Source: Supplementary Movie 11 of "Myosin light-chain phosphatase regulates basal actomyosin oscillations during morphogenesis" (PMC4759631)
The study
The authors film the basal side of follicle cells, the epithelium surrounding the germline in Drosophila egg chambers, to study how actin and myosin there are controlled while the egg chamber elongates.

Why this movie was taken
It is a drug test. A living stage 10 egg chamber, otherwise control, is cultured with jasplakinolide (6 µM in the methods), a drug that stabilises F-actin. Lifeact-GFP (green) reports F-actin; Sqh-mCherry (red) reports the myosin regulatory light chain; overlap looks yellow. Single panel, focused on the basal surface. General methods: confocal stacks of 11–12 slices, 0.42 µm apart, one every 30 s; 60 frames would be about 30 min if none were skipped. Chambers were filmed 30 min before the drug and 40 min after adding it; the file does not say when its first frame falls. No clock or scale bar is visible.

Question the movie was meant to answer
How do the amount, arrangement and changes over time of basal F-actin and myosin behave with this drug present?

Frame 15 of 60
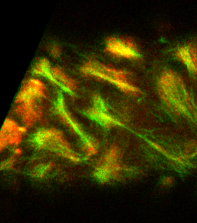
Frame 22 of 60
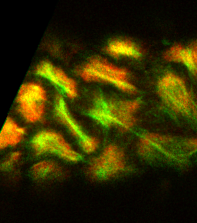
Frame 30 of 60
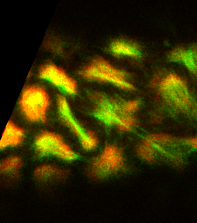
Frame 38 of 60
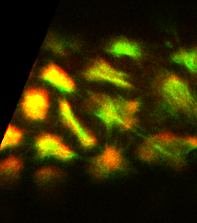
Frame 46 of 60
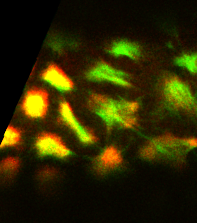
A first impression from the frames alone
Myosin-rich flank on one side of an actin core later fills with F-actin, turning a thin bundle into a wide plate. Seen: from frames 14–16 Sqh fills a strip along one side of each Lifeact core and the core stays at the edge of that strip. Lifeact then rises across the strip: by frames 27–31 in the bundle above the oval, and by frames 38–46 in the broad oblique bundle, where it occurs as Sqh leaves. The slit between core and flank strand in the oblique bundle is mostly filled by frame 60. The slender bundle also loads first on one flank, but on the opposite side, which a constant channel offset cannot give. Inference: myosin may recruit or sweep in actin that the drug then preserves, so a pulse leaves a lasting structure and the side of growth is polarised within the cell.

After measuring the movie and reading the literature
Myosin fills bundle's side before actin, once clearly
In one movie of fly egg-chamber cells treated with an actin-stabilising drug, myosin clearly spread along one side of one actin bundle before actin thickened there; a second of the three bundles looked similar without a firm delay, a third did not, and most actin patches shortened, so old filaments may simply have been gathered up.

What would decide the cause, blocking myosin in drug-treated cells, cannot be done here, and there is only one drug movie. What follows is description plus a ranked inference.

Seen. In the broad oblique bundle, myosin widens from 5 to 13 pixels between frames 12 and 16 while the actin core stays at 5-6. Its flank reaches half its actin rise 10 frames after half its myosin rise (95% range 4-15; 4 of 6 segments agree). The bundle above the oval looks alike, with myosin first in 5 of 6 segments, but its 2-frame lag includes zero. The slender bundle loads on the opposite side, as reported, but actin rises with myosin on that side, and earlier on the other. So the sequence is clear in 1 of 3 bundles. Over 13 plates myosin was first in 7, tied in 1, later in 5. Early core alignment and opposite flanks in neighbouring bundles exclude a constant channel offset. Filling does not need myosin to leave: above the oval both peak together.

A new measurement: actin length falls by at least a fifth in 10 of 13 plates, including all three named bundles, whereas whole-plate width grows by a fifth in only 4 of 13, including one named bundle. 'Shortens' is therefore safer than 'widens'. Across each named bundle, actin per length times length stays within 10% over the filling period, and the surroundings empty. This suits a stabilised network being drawn into a stubby patch.

Against that reading: background-subtracted actin rises in 10 of 13 plates and raw actin in 4 of 13, while the whole frame dims 14%, so new assembly may contribute. The oblique bundle shortens slightly before its flank loads, so flank myosin need not be the driver. I hold compaction at about even odds; recruitment and two separate drug responses remain open.

Controls: DMSO and S10 movies keep both channels together, leaning to actin first, as the paper says for untreated cells. Lasting actin after myosin loss was no more common than in DMSO by median.

The paper's Fig. 7c shows this field and Fig. 7e plots one cell with early myosin and a later second actin rise, but the text discusses neither the delay nor sidedness nor shortening. Myosin pulses that gather cortical actin into lasting bundles are known from cultured cells, and stabilised rings can still contract. What is left is a modest new case: one clear bundle, and shortening in 10 of 13 plates of one movie.

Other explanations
1. Myosin recruits new actin, preserved by the drug (about 20%). For: lag in the oblique bundle; background-subtracted rise in 10 of 13. Against: 1 of 3 bundles with a firm lag; 5 of 13 plates reversed.
2. Two drug responses with different speeds that coincide in place (about 18%). For: Fig. 7e, one cell with early myosin plateau and later second actin rise; oblique Lifeact rises smoothly with no step at the Sqh rise. Against: in the oblique bundle, fill is in the Sqh strip.
3. Depth, cell tilt or projection (about 12%). For: curved surface, maximum projections, global red/green shift up to 2.3 px late. Against: cores aligned early, opposite flanks in neighbouring bundles, a 13-px Sqh sheet beside a 6-px Lifeact core in one frame.
A constant channel offset alone is rejected on the same facts.

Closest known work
Nearest outside paper: PMC7877910 (opened, passages): myosin II pulses reorganise cortical actin meshwork into bundles that recruit more actin and mature into stress fibres in U2OS cells. Same: myosin pulse, then actin gathered into a lasting structure. Differs: cultured cells, no drug, bundles not plates.
PMC4759631 (source, opened): same field and a whole-cell delay in Fig. 7. Left as new: one-sided loading with delayed actin fill inside 1 bundle, and shortening in 10 of 13 plates of one movie.
PMC5584170 (opened, one passage): yeast rings in permeabilised cells contract fully when actin is stabilised with jasplakinolide. Same: stabilised actin still contracts; differs: ring, no actin delay.
PMC11001887 (opened, passages): later follicle cells with basal F-actin/Myosin-II separated in space and time. Same tissue; no drug, linked to expansion.
PMC5865161 (opened, passages): basal myosin pulses persist when myosin cannot load on actin. PMC7263567 (opened; keyword search found little relevant). Searches for jasplakinolide in follicle cells gave no other paper.

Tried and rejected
General myosin-first rule: rejected, 7 of 13 plates earlier, 1 equal, 5 later. Movie-wide lag: of 102 blocks, 54 at zero, 30 with Lifeact later, 18 earlier; weak. DMSO: 166 of 224 at zero, 47 Lifeact earlier, 11 later; S10 control: 235 of 271 at zero, 35 earlier, 1 later. Lasting actin after Sqh falls: median Lifeact retention at the Sqh trough equals DMSO (0.61 and 0.61), wider spread under drug (0.38-0.97 against 0.52-0.70), so retention is local (e.g. top plate core: Sqh 238 to 59, Lifeact 221 to 169), not general. Spatial red/green correlation did not separate drug from control. Pure conservation of Lifeact: not shown. Real minutes were not assigned: Fig. 7c's 15 min label falls near frames 44-46, which does not fit 30 s frames counted from drug addition at frame 1.

